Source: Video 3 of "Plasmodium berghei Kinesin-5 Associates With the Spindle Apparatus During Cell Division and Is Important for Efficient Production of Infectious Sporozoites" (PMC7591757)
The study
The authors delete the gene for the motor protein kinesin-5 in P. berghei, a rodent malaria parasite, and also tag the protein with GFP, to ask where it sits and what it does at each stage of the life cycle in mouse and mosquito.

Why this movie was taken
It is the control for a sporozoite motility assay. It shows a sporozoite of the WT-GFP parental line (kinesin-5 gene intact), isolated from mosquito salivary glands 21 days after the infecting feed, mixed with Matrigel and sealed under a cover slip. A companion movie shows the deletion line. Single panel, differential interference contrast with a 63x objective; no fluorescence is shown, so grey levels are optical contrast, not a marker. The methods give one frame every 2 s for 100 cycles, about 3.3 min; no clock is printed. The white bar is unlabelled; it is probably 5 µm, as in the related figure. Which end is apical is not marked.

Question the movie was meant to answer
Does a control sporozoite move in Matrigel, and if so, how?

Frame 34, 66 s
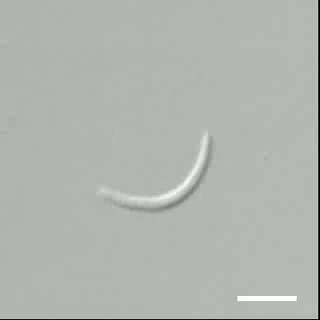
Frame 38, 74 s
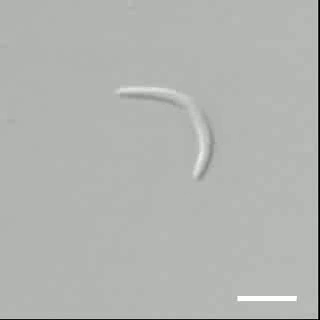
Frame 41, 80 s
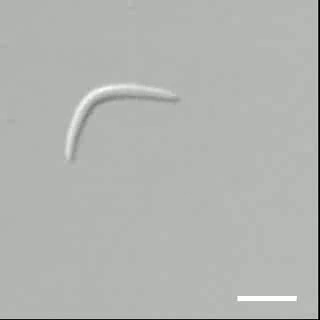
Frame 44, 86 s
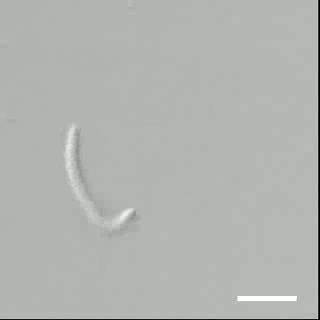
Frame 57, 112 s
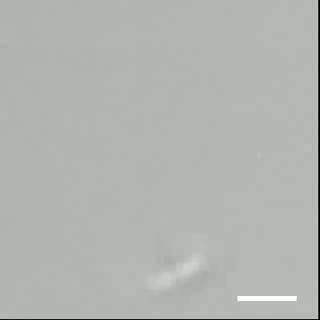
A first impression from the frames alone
The body appears to thread through one fixed point where its tip had stopped. Seen: the tip barely moves in projection from 84 to 86 s while a hook forms behind it. At 90 s a bright focus lies within about 1 µm of that tip position (if the bar is 5 µm). A second focus ends the still-sharp tail, and the body between them is lost from focus. At 96 s a bright focus is still near the same spot, with a thin arm extending beyond it. By 100 s the tail lies close to that spot and the body is almost straight on the far side. Inference: the tip was not simply held and buckling. It may have found a gap or grip in the gel and drawn the body through it in an arch out of the plane, much tighter than its usual 4-5 µm path radius. Pore-like steering of this kind would matter for how sporozoites choose routes in skin.

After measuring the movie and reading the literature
Parasite's tip stalls, body loops, then follows
In one film, a malaria sporozoite gliding in gel nearly stopped at its front tip for about 8 seconds while its rear kept coming; the body apparently bulged into a tight loop out of the focal plane, then followed the tip onward, so no pore is needed to explain why the body passed the stopping point.

Two tests that this claim needs could not be run: depth imaging, and following a marked front through the out-of-focus frames. What follows rests on projection.

A P. berghei sporozoite circling in Matrigel changes behaviour at 84 s. Until then tip and tail each advance about 2.7 µm per 2 s frame, with circle fits of 3.3-5.8 µm radius (bar assumed 5 µm). From 84 to 92 s the tip moves about 0.5 µm net while the tail advances about 7.9 µm. The body kinks in the plane (86 s), then leaves focus between two bright foci 2.4-2.8 µm apart. Between them 6.5-9.4 µm of body must be hidden, 2.3-3.5 times the direct distance: a loop. From 94 s the tip moves faster, the loop shrinks into view, and by 100 s the body is nearly straight.

The first reader took this as threading through one fixed point. The measurements do not support that. The exit focus drifts 1.1 µm backwards and by 94-96 s is the flank of the loop; the entry focus, where no tip had stopped, is steadier. The body does pass the stall site, within 0.12-0.46 µm, but at 24 sites in ordinary gliding it passes former tip positions within a median 0.12-0.17 µm. Following its own path is the rule.

The unusual part is the stall. A similar event occurs in Video 4, one kinesin-5 deletion cell: the tip creeps 0.4-0.8 µm per frame, the body doubles into a visible ring and is paid out along the tip's line. That makes 2 of 2 Matrigel cells and 0 of 2 cells without Matrigel, too few to name the gel as the cause.

I read it as a front held or blocked while the rear pushes, so that the body buckles (about 65%; stall and stored length seen, holding and compression inferred). Against it: the tail itself slows at 92 s, the fall in hidden length at 94 s is near reading error, and in Video 4 the tip creeps. A sharp corner that stays in place in Video 4 (f62-66, by eye) leaves room for guidance by local gel structure. A free steep turn remains the main rival.

The source paper's passages and Figure 1 report ordinary gliding and percent motile only. Sporozoite bending in Matrigel is already described, as are helices and hindrance by small pores; obstacle buckling is known in cyanobacteria. What remains new is the timed stall, loop and release in two cells, a modest lead.

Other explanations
1. Free three-dimensional steep turn crossing the focal plane (about 17%). For: helices are usual in Matrigel and this cell is out of focus from about 104 s. Against: a steadily moving tip would not stay put for 8 s in projection and reappear at the same place; in Video 4 the stalled tip stays visible while the loop forms. A purely axial dive and return needs z data to exclude.

2. Pore or grip threading (first reader; about 12%). For: the body passes within 0.12-0.46 µm of the stall site, and in Video 4 f62-66 a sharp corner stays at about one place while the body slides round it (by eye), so local gel structure may guide the path. Against: ordinary gliding passes former tip sites at least as closely (24 sites); the exit focus drifts 1.1 µm backwards; the entry focus, where no tip stopped, is steadier; stored length is not predicted by pulling through a hole. A gap letting the tip finally advance is not excluded.

3. Active flexing with front adhesion (about 5%). These pictures cannot separate it from buckling; no test was possible.

4. Splice, drift or focus artefact (about 1%). No duplicate frames; body continuous across f43-51.

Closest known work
All opened by keyword passages, none read in full.
- Nearest: PMC12583564. Wild-type P. berghei sporozoites in Matrigel show dramatic curvature changes and the authors mention bending on interaction with the environment. Same: bending in Matrigel. Differs: max-projected tracks; no tip-stall-and-loop sequence in the passages read. Left as new: only the timed order stall, stored loop, release, in 2 cells.
- PMC8033522: helical paths in gels; small pores slow or stop sporozoites; vertical movers leave focus. Differs: tracks and speeds, not body shape during a block.
- PMC12884444: traction largest at the rear, weakest at the front, with rupture events. Differs: flat gels, no loop in the passages read.
- PMC12606807 (review): stick-slip with polar adhesions, helices, pore-size effects; no tip-pinned loop in the passages read.
- PMC3116815 (one passage; abstract): obstacle arrays guide sporozoite paths.
- PMC11178357: gliding cyanobacterial filaments buckle when the front hits an obstacle and can escape by reorienting the front. Similar mechanics; different organism.

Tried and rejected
- Automatic tip detection: the apparent stall at f14 was a fading tip; at f31 tip and tail pause together.
- Fixed exit focus as evidence for a pore: rejected after its 1.1 µm drift and the ordinary-gliding comparison.
- Skeleton body length through f45-50 failed because the body breaks into pieces, so a range of body lengths was used.
- Duplicate or spliced frames: none.
- A claim that kinesin-5 is not needed for this behaviour: dropped, as it would rest on one deletion cell.
- Searches for buckling, stick-slip and apical pinning mostly returned unrelated papers.

